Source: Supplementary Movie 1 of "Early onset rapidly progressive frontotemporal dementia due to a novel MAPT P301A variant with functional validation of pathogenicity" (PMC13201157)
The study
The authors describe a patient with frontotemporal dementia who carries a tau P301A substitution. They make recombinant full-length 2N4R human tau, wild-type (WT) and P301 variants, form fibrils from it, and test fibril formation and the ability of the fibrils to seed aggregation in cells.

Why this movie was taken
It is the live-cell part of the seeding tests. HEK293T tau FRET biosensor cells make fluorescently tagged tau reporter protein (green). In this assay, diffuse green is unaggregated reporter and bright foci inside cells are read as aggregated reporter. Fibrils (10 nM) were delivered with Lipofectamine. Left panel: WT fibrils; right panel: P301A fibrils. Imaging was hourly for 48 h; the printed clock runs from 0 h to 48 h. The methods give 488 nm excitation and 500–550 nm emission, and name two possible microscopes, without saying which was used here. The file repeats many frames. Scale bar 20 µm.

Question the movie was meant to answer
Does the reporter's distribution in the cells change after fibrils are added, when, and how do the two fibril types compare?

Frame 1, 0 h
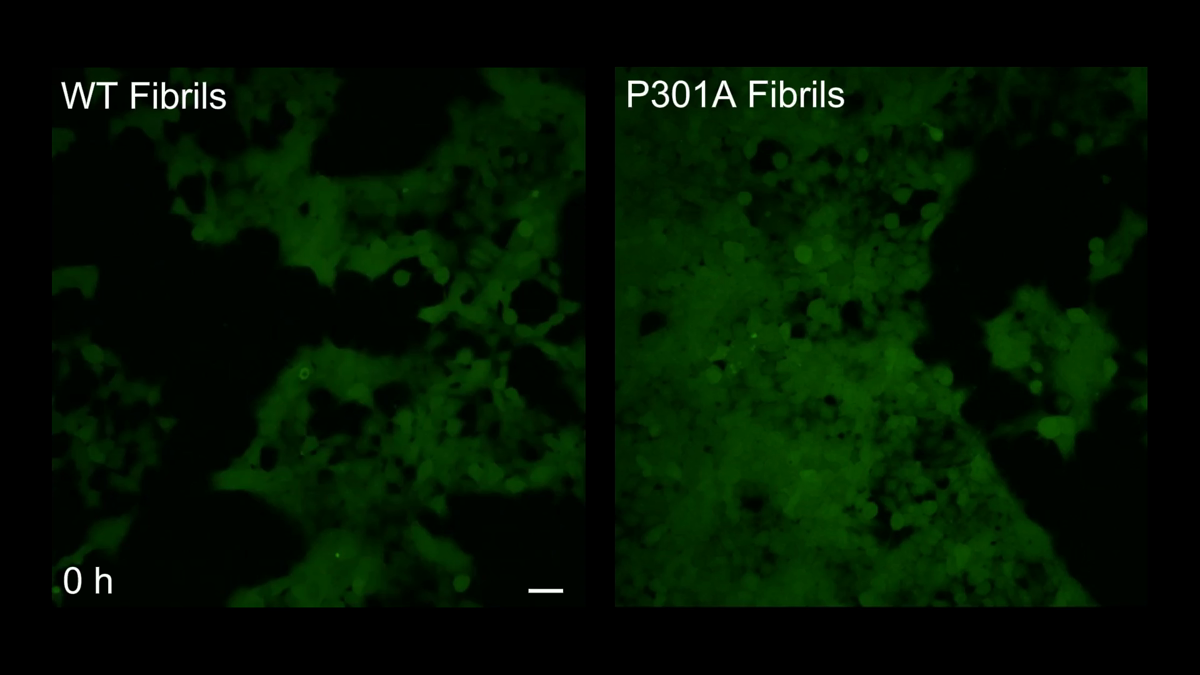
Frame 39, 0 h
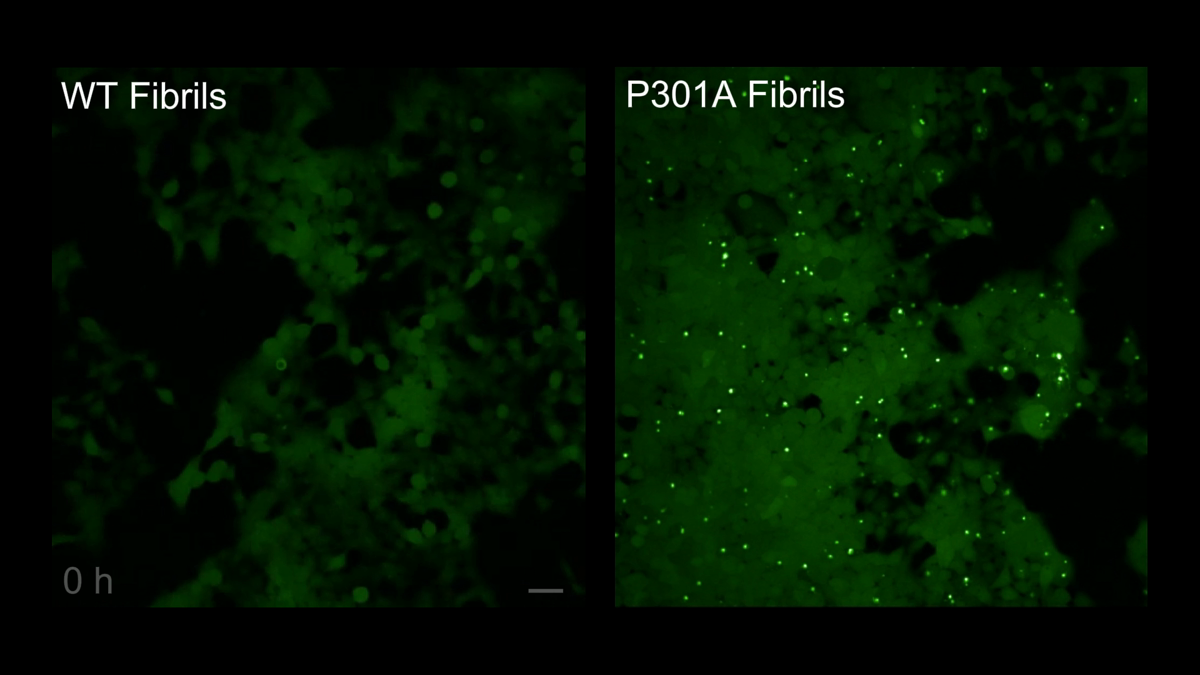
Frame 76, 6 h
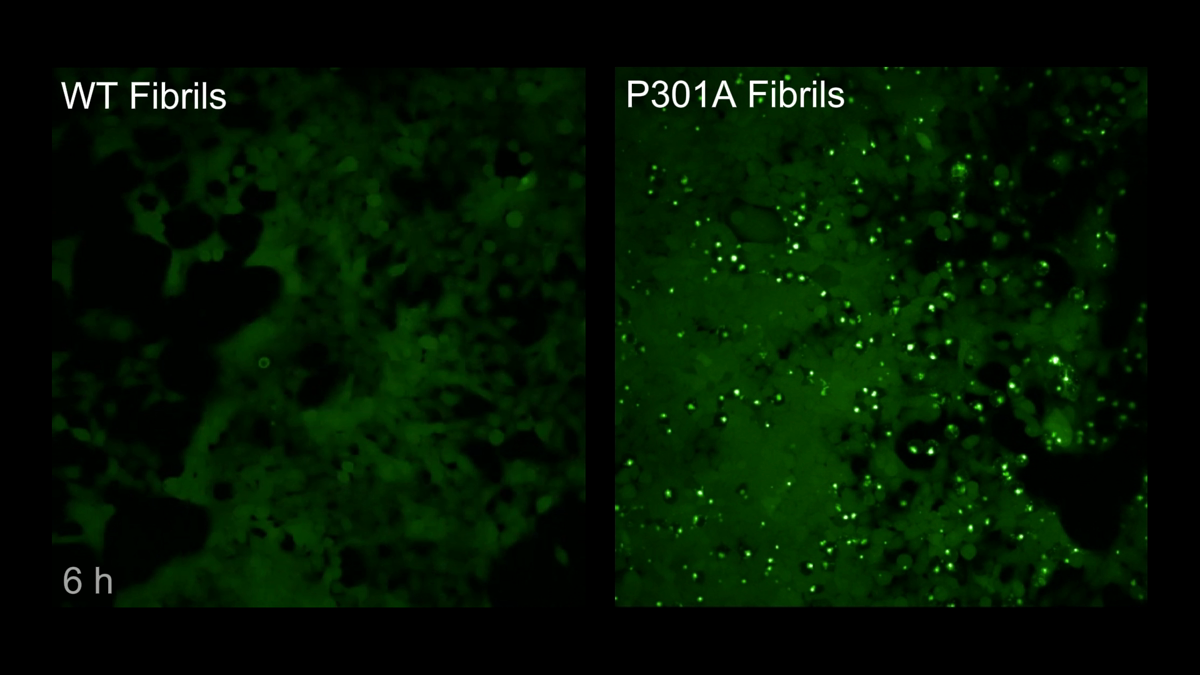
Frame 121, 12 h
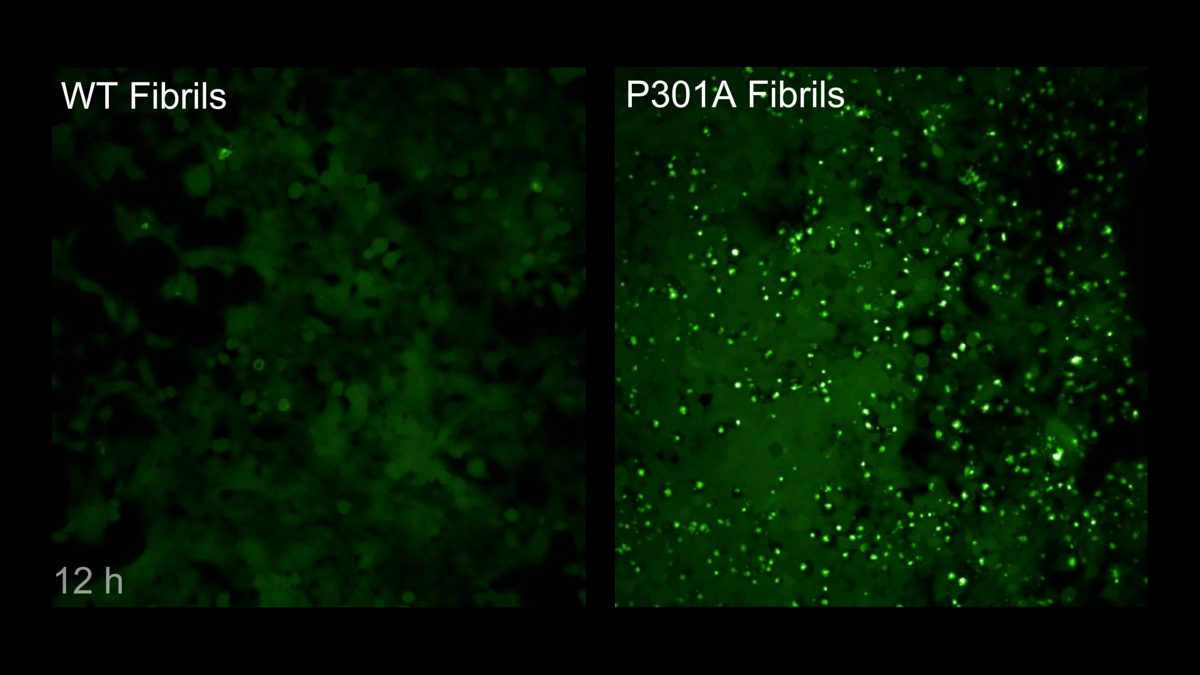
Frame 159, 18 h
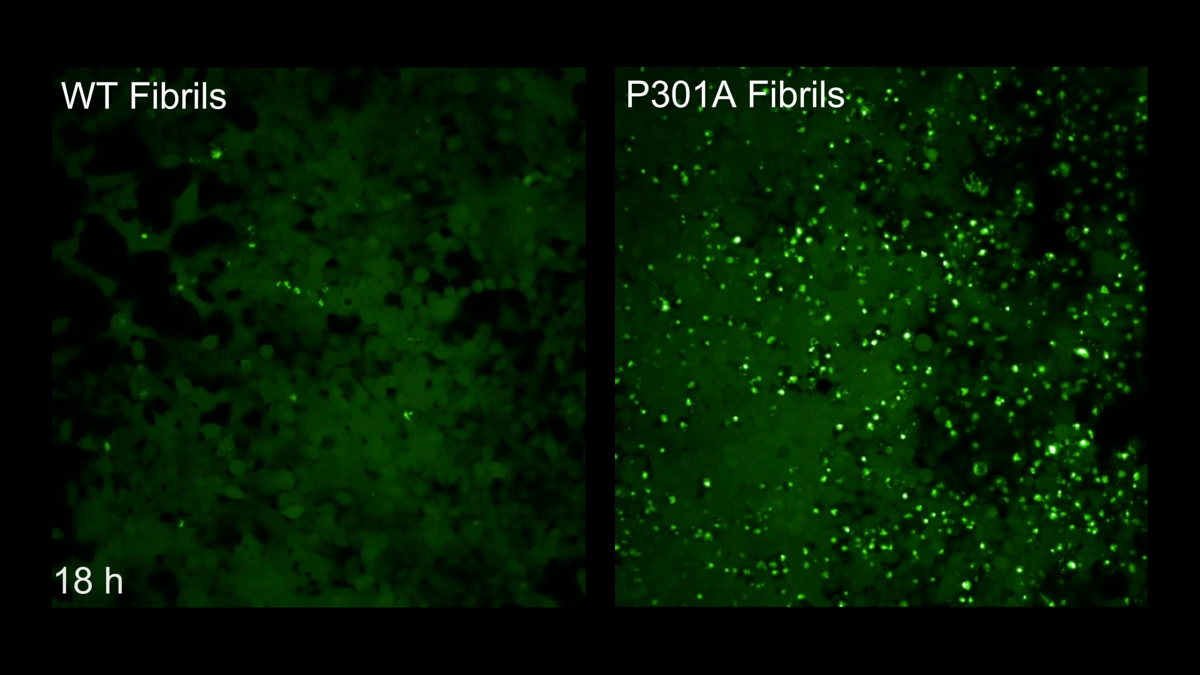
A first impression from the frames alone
The two fibril types differ more in lag than in the rate at which foci accumulate once underway. The counts in the notes give P301A about 30-35 new foci per hour from the start to about 16 h (155 at 5 h, 315 at 10 h, 525 at 16 h), with almost no lag. WT has a lag of 12-14 h, then settles near 14-16 per hour. The running rates therefore differ only about twofold, while early snapshots differ at least thirtyfold. A long lag before a moderate rate could mean that WT seeds must first be remodelled, fragmented or released from lipid or endosomal compartments, or must grow longer before becoming visible. It need not mean that there are simply fewer of them. The comparison is limited by one field per condition, growing cell number and foci that are not cells.

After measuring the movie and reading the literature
Wild-type tau seeds start late, then catch up
In one filmed field of cells per fibril type, clumps appear within the first hours after mutant P301A tau fibrils, whereas normal-tau fibrils do almost nothing visible for 12-15 hours and then make clumps at roughly 35-45% of the early mutant rate; the paper's own Supplementary Figure S2 already plots this.

Tau biosensor cells turn from an even green to bright foci when added fibrils seed the reporter. The first reader said that wild-type (WT) and P301A fibrils differ more in when foci start than in how fast they accumulate afterwards. In the one field shown for each, the pixels bear this out. Why it happens is untested: no seed dilution, matched fibril number or labelled seed was imaged.

The movie contains 48 hourly images. P301A foci rise straight from time zero at about 32 per hour to 16 h. WT stays at 4-10 background spots until 13 h, turns upward, then rises at 13-14 per hour. A delayed line with onset near 20 h fits WT better than an exponential, so the stated 12-14 h is the time of first foci. The early-P301A to late-WT rate ratio is 2.4 per field and 2.6 per covered area. The lag holds over three thresholds and in 4 of 4 quadrants, which are not replicates; there the rate ratio runs from 1.6 to 3.0.

Some results cut against a simple reading. The rates compare different hours: after 30 h P301A saturates and slows to or below WT's rate. Tracked WT foci (n=10) brighten slightly more slowly than P301A foci (n=49), though by far less than the lag. Early WT foci are clustered.

The source paper already plots the result. Supplementary Fig. S2 shows aggregates per cell with SEM and a flat vehicle line: P301A without lag, WT flat to about 13 h and then steady. From my reading by eye the ratio is 2.9 and the WT lag extrapolates to 17 h. The text says earlier onset and faster accumulation without separating them.

The suggestion that a long lag points away from fewer seeds is weaker. In tau biosensor cells, more seed alone shortened the lag and raised the plateau, with little change in fitted slope (PMC8244646). This is close to the reader's refuting test, though with brain extracts and a dimensionless slope. With 3-5 h doubling of small aggregates in HEK cells (PMC7614924), the paper's 72-fold potency gap could give a lag of this size (arithmetic only). Poor match to the reporter or slow seed release remain possible.

Fig. 4A reports about 53% FRET-positive cells for 10 nM WT at 24 h, against about 0.1 aggregate per cell in S2, so the readouts disagree. WT foci that start as groups of specks were seen in two places only and not confirmed by measurement.

Verdict: a real difference, already in the supplement, with a known dose-dependent precedent.

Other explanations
1) WT seed matches the reporter poorly, so early templating is slower at equal seed number. The standard line carries P301S (PMC8244646); that this exact line does is inferred. For: P301L, P301S and P301A fibrils are all 45-72 times stronger than WT. Not separable here; may act together with the best explanation. About 0.2. 2) Slow release, fragmentation or remodelling of WT seeds. For: WT fibrils look longer in the one TEM image (impression, not measured), and I found no fibril sonication step in Methods. Against: tau entry to the HEK cytosol levelled off around 6 h in PMC9108550 (P301S tau; lipofection in that time course not checked). Untested here. About 0.15. 3) Field choice, density or focus. Against: 4 of 4 quadrants (one field each) and the averaged S2 curve agree. Under 0.05. 4) Detection threshold or slow brightening. Against: onset unchanged over thresholds 15-40. Partly for: WT foci brighten slightly more slowly, but by an hour or so, not 20 h. Under 0.05 as the whole cause. 5) WT foci multiply by division or spread. Against: a delayed line fits much better than an exponential. For: early clustering, 7.5 times chance at 18 h, 1.2 at 47 h. A local contribution is not excluded; about 0.05.

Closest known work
Nearest: PMC8244646 (opened): live imaging of tau biosensor cells; lag and plateau depend on seed dose, growth slope hardly does, and stronger-seeding cases start earlier. Same: assay type, lag separable from slope. Differs: brain extracts, logistic fit with lag as time to 25% of final count, no WT versus P301A. Left as new beyond that and Fig. S2: only the explicit numbers for lag and slope for this one pair. PMC7614924 (opened): small aggregates in HEK cells double every 3-5 h; P301S seeds, the reporter's sequence varied rather than the seed's. PMC9108550 (opened): cytosolic entry in HEK cells plateaus around 6 h, lipofection boosts entry 50-100 fold; P301S tau. PMC11849630 (opened): deltaK280 versus WT, test-tube lag about 18 h for WT and none for the mutant. PMC4294473 (opened): seed conformation and potency; no lag/slope split in the passages read. PMC12934672 (opened): live HEK293T biosensor imaging of nuclear aggregates. PMC13671035 (opened): no match to the kinetic terms.

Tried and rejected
Exponential and power-law WT growth (worse fits). Cell cover as the cause of the lag (normalising leaves 19-21 h). Threshold effect. Slow brightening as the whole cause. Difference in peaks per newborn focus: none found. Shower detector: failed on cell outlines, counts not used. First quadrant split faulty, redone. First tracking run gave no output, redone. Not possible here: seed dilution, matched fibril number, labelled seeds, vehicle movie, replicate movies.

